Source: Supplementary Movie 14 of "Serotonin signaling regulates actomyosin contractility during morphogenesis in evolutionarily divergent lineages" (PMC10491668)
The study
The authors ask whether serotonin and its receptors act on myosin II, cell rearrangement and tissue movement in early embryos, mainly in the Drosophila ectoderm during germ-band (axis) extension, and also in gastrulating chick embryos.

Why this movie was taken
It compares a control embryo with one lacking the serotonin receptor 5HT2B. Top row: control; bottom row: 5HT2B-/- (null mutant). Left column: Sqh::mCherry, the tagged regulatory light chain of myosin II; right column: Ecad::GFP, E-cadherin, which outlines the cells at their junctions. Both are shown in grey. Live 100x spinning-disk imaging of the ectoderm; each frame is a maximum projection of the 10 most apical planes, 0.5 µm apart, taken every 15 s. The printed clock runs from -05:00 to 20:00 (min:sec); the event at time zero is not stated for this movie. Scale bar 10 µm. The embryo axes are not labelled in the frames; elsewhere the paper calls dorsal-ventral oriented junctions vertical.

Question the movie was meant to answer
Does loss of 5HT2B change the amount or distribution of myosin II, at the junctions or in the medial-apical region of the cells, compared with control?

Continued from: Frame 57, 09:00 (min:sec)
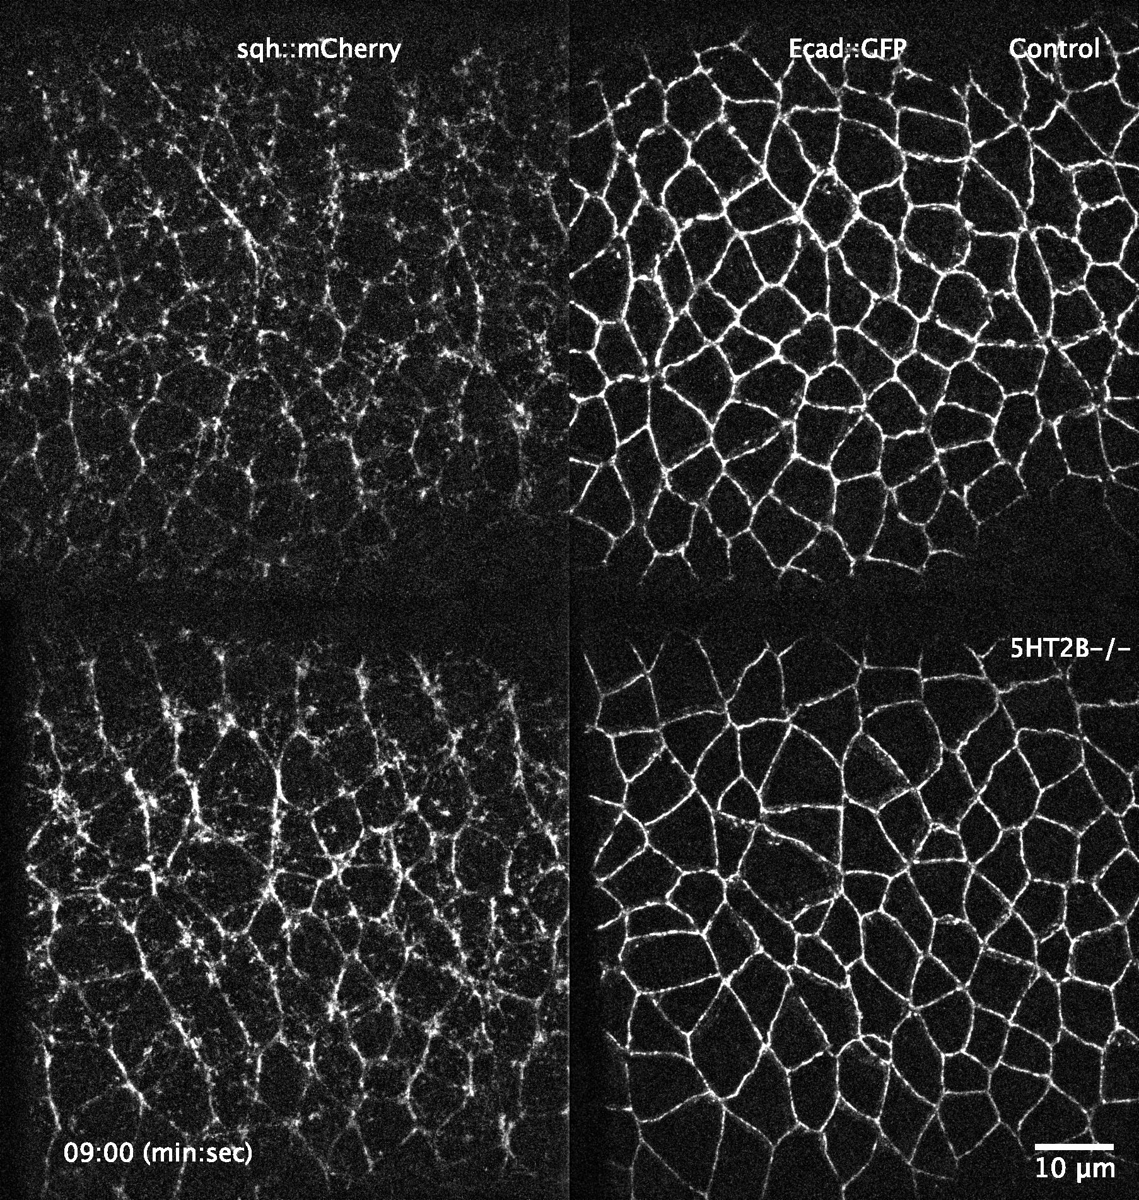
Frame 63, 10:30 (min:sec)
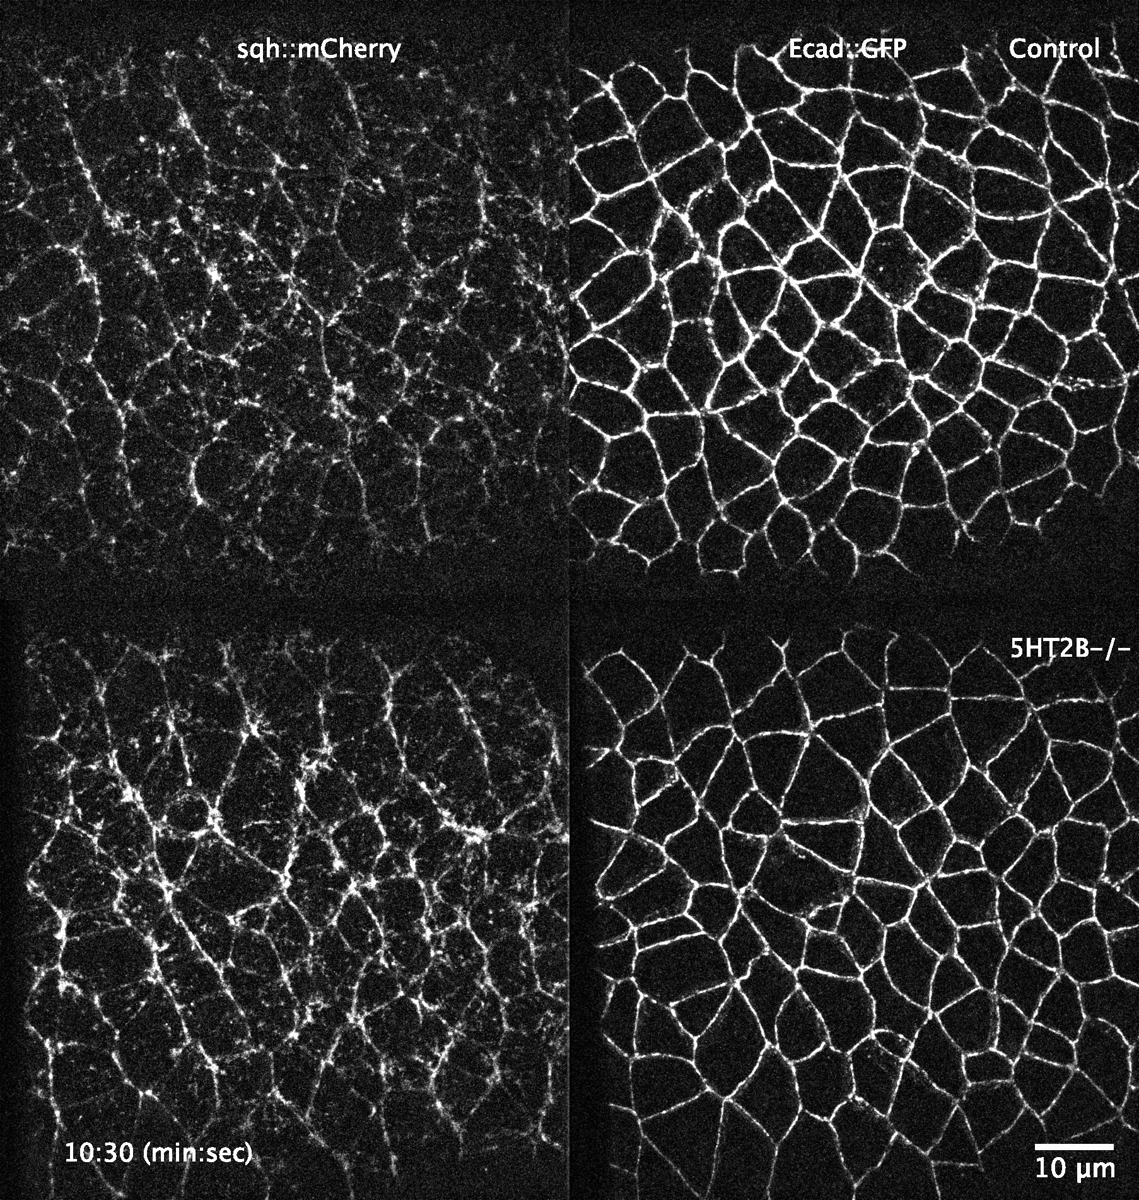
Control cells remodel quickly as they move, still without a sustained rise in actomyosin. Lines of Sqh on vertical junctions break up within 15 to 30 seconds into scattered clusters, then partly re-form by 10:30; the transverse junction that brightened at 09:00 loses its signal, so that load was transient. The sheet travels about 8 µm laterally in 90 seconds, while cells farther from the formerly stretched edge move toward it most, again fitting convergence. A second multicellular vertex, where about five cells meet, travels with the sheet unresolved, and the dotted contact near the first breaks into clearer E-cadherin puncta, probably junction remodelling.

5HT2B-/- cells pass through a similar cycle: medial clumps spread around 09:30 to 10:15, then junctional lines and vertices dominate at 10:30. Their junctions still hold about 1.5 times the control's Sqh, but over the apices the two embryos now differ little, so the lasting excess is mainly junctional. The small cell beside the large central one shows a clear Sqh ring but little constriction. Most neighbours shift only 2 to 4 µm, although the sheet still narrows by about 4% a minute against the control's 6%, so junctional myosin is accompanied by real local convergence.

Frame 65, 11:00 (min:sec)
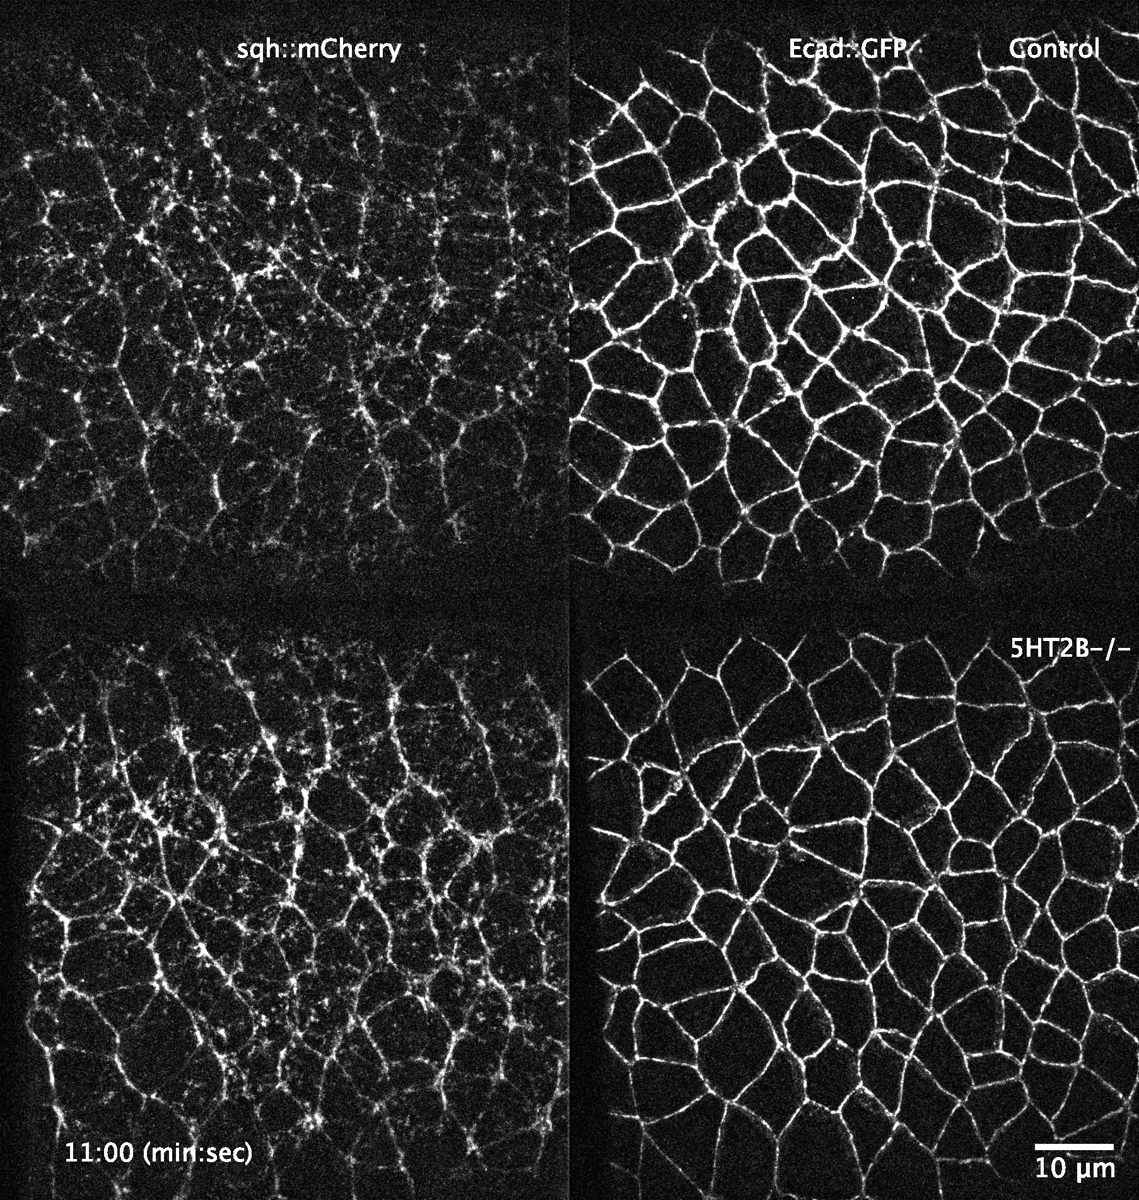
Control cells deform their contacts within seconds while keeping the same modest myosin load. Above the middle of the sheet, several E-cadherin belts become wavy by 10:45 to 11:00, one beside a fresh group of Sqh clusters. A local apical or junctional pull has probably gathered slack membrane there, since a taut junction would be straight, although compression from neighbours could also buckle it; the sheet is converging quickly at this moment. The vertical Sqh lines fragment again, and the five-cell vertex moves about 3 µm without resolving, so intercalation there is still incomplete.

5HT2B-/- cells shift back toward medial myosin. Dense clumps spread over the apices beside the small ringed cell and lower in the field, while the ring itself becomes less distinct. Central junctional lines persist, and several fan out from a point where many cells meet, so the excess can still focus on vertices. Mutant cells move about 1 µm in these 30 seconds against 3 to 4 µm in the control, so bulk transport still differs about fourfold.

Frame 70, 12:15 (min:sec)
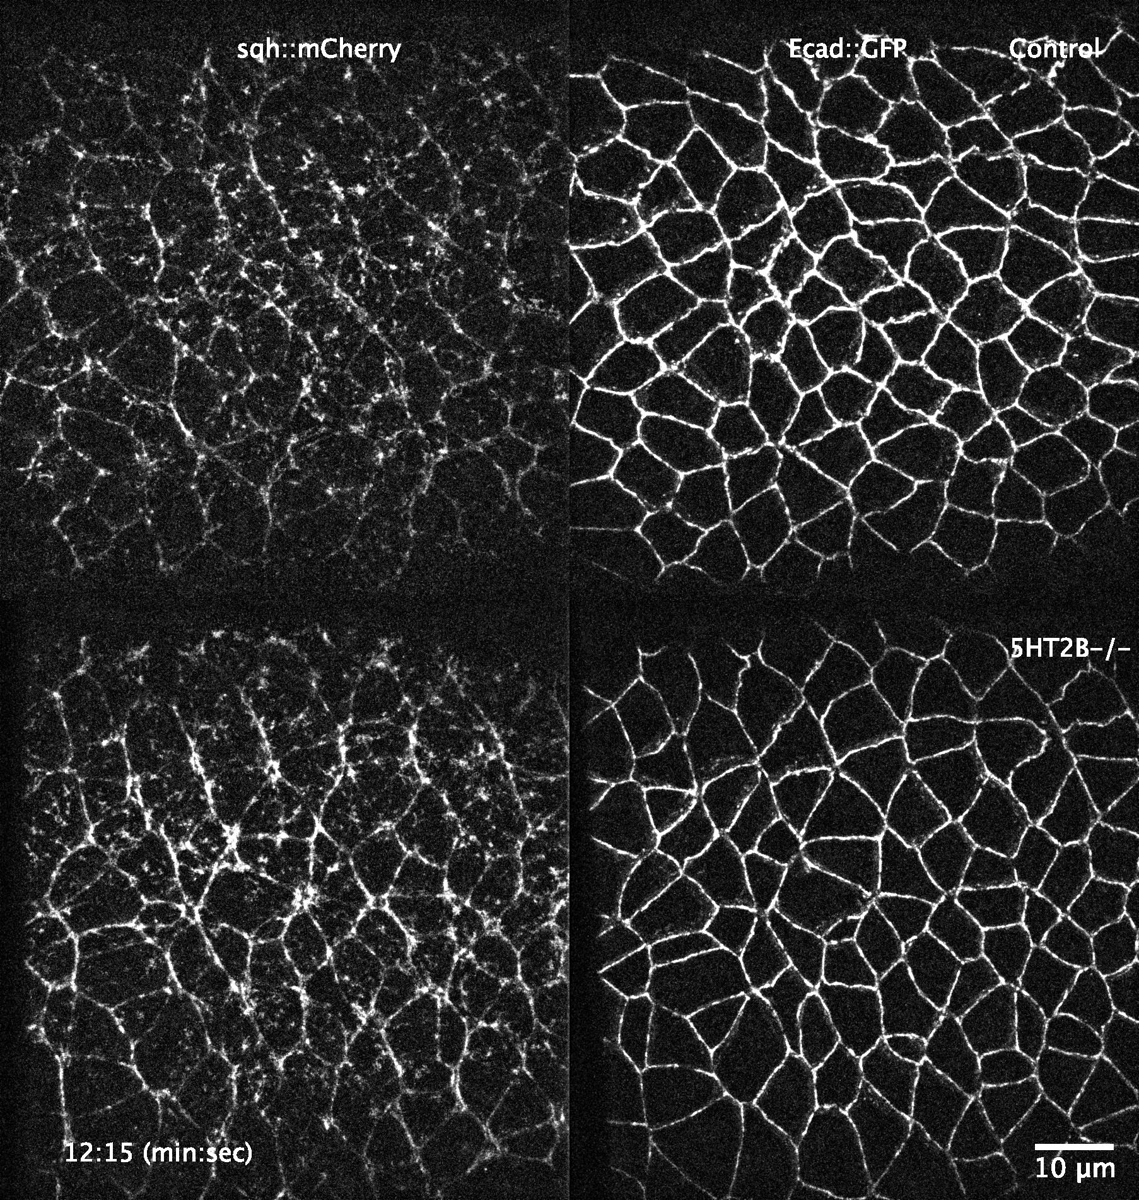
Control cells are crumpling and crowding some contacts as the sheet carries on moving, again without a higher overall myosin load. One contact next to a rounded cell goes from wavy to tightly folded and stays so for about a minute, so membrane slack there outlasts a single Sqh flicker. Nearby, several narrow apices press together along the dotted contact, bringing their E-cadherin belts close, probably through local contraction plus compression from neighbours. A long, broken Sqh line spans successive vertical junctions at 12:15. The five-cell vertex travels about 7 µm with no clear new contact.

5HT2B-/- cells shift myosin from dispersed medial clumps at 11:15 to vertical lines by 11:45, then to dense foci at 12:15. One focus lies at the small ringed cell, whose apex now looks narrower, the first hint that its excess myosin constricts it. Contacts there stay mostly straight and most cells move only 2 to 4 µm. The sheet still narrows by about 4% a minute against 6 to 7% in the control, so tension is not merely cancelled between neighbours, although tension itself is not measured here.

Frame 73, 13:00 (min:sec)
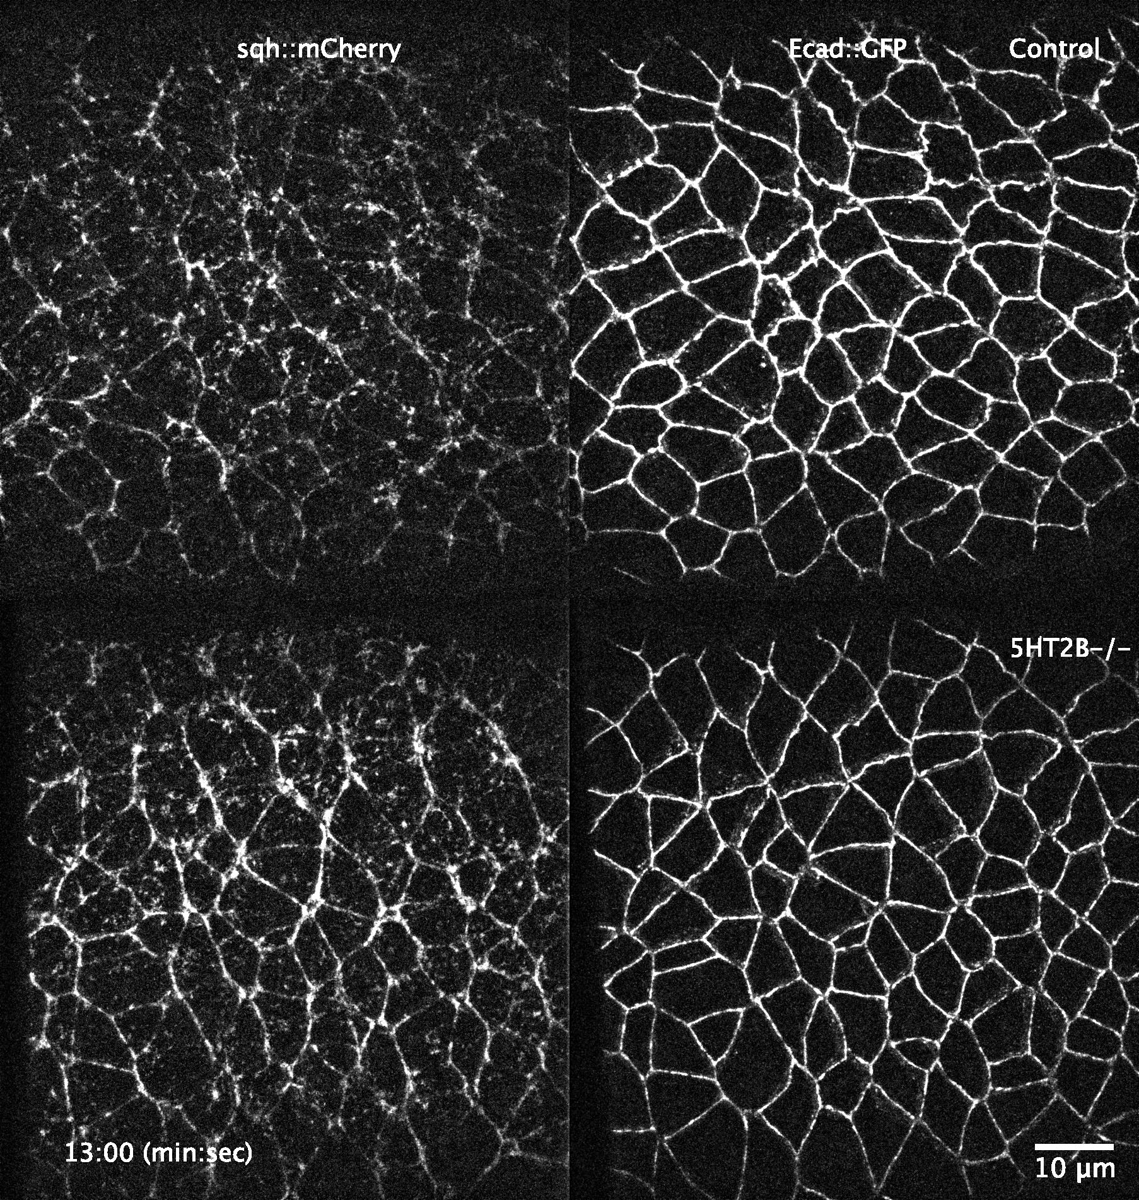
Control cells are relaxing some crumpled contacts while others fold, so membrane slack behaves as a passing local strain. The tightly folded contact beside the rounded cell straightens by 13:00, while contacts farther from the formerly stretched edge become more jagged. Nearby crowded apices partly reopen but stay small and irregular, probably as pulling shifts between neighbours. The long vertical Sqh line breaks into clusters within 15 to 30 seconds and re-forms only in pieces. The five-cell vertex moves nearly 4 µm and still has no clear new contact.

5HT2B-/- cells move back from dense medial foci to junctions. One vertical line near the centre strengthens from 12:30 and persists to 13:00, with bright vertices around it. The focus at the small ringed cell fades and its apex narrows no further, weakening my earlier hint of lasting constriction. Contacts stay mostly straight and central cells shift about 1 to 3 µm. The excess thus persists in amount, while its location keeps cycling.

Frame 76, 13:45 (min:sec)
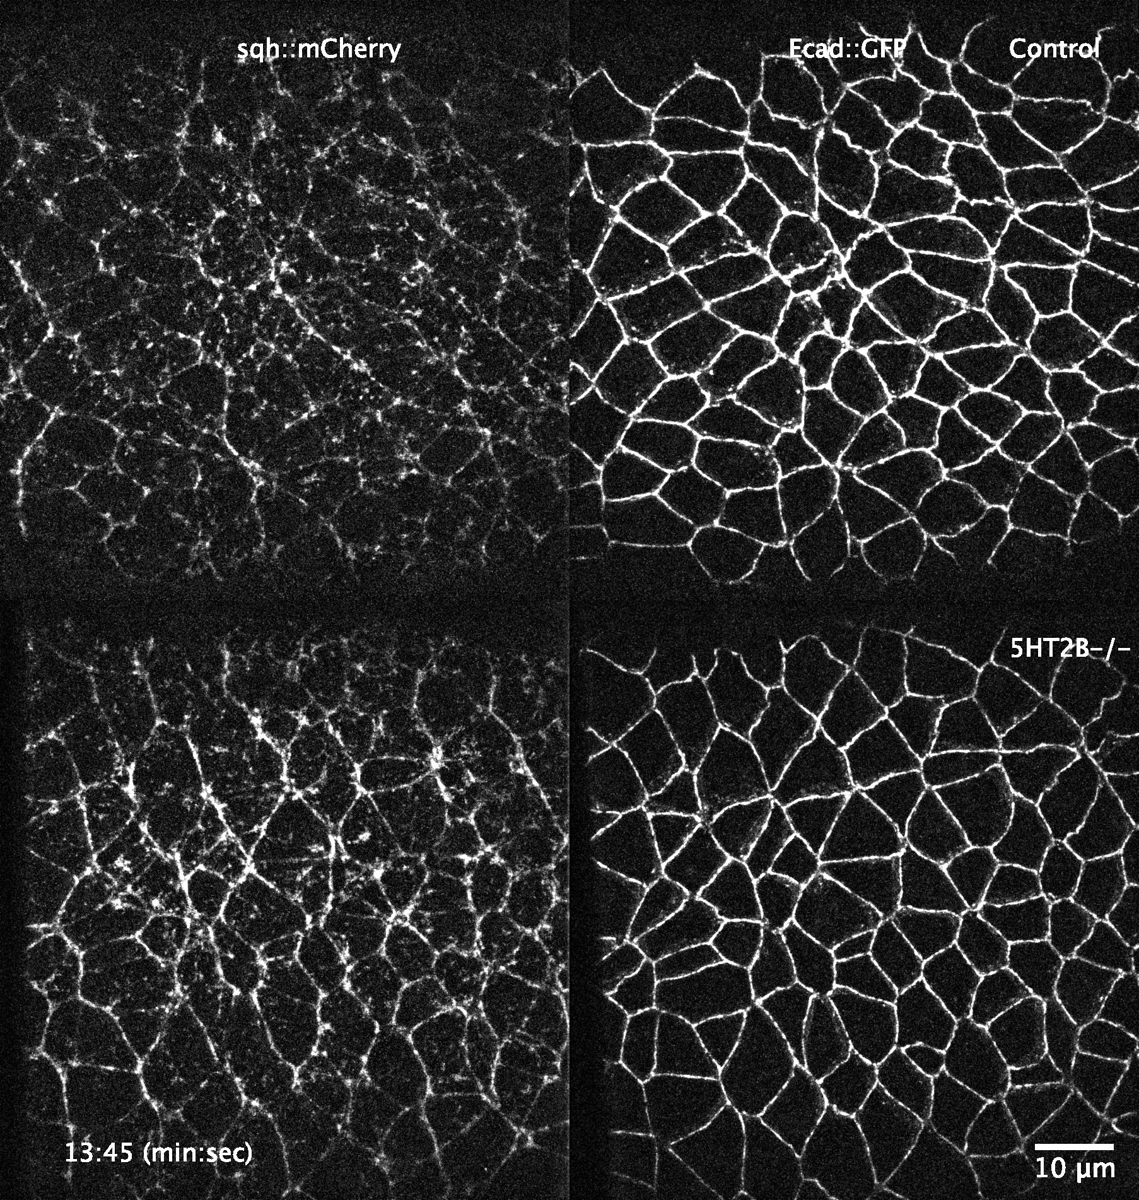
Control cells are contracting a small crowded group of apices again, showing that the partial reopening seen at 13:00 was brief. The narrow apices collapse further between 13:15 and 13:45, and their E-cadherin belts fold into a dense, jagged patch with puncta inside and beside it, perhaps from membrane folding or junction uptake. Sqh clusters gather at this patch and along a broken line leading away from it, so active local pulling probably contributes, beyond compression by neighbours. Elsewhere, Sqh lines fragment without an overall rise. The five-cell vertex travels about 4 µm and remains unresolved.

5HT2B-/- cells keep their larger junctional myosin load but redistribute it: the strong central vertical line weakens after 13:15, while medial clumps gather over apices to one side and other junctional lines persist. Sqh still radiates from a multicellular vertex. Most contacts stay straight and central cells shift only about 2 µm, yet the sheet narrows and lengthens by about 4 to 5% a minute, the same as the control. High junctional myosin here goes with steady, smooth convergence rather than local crumpling.

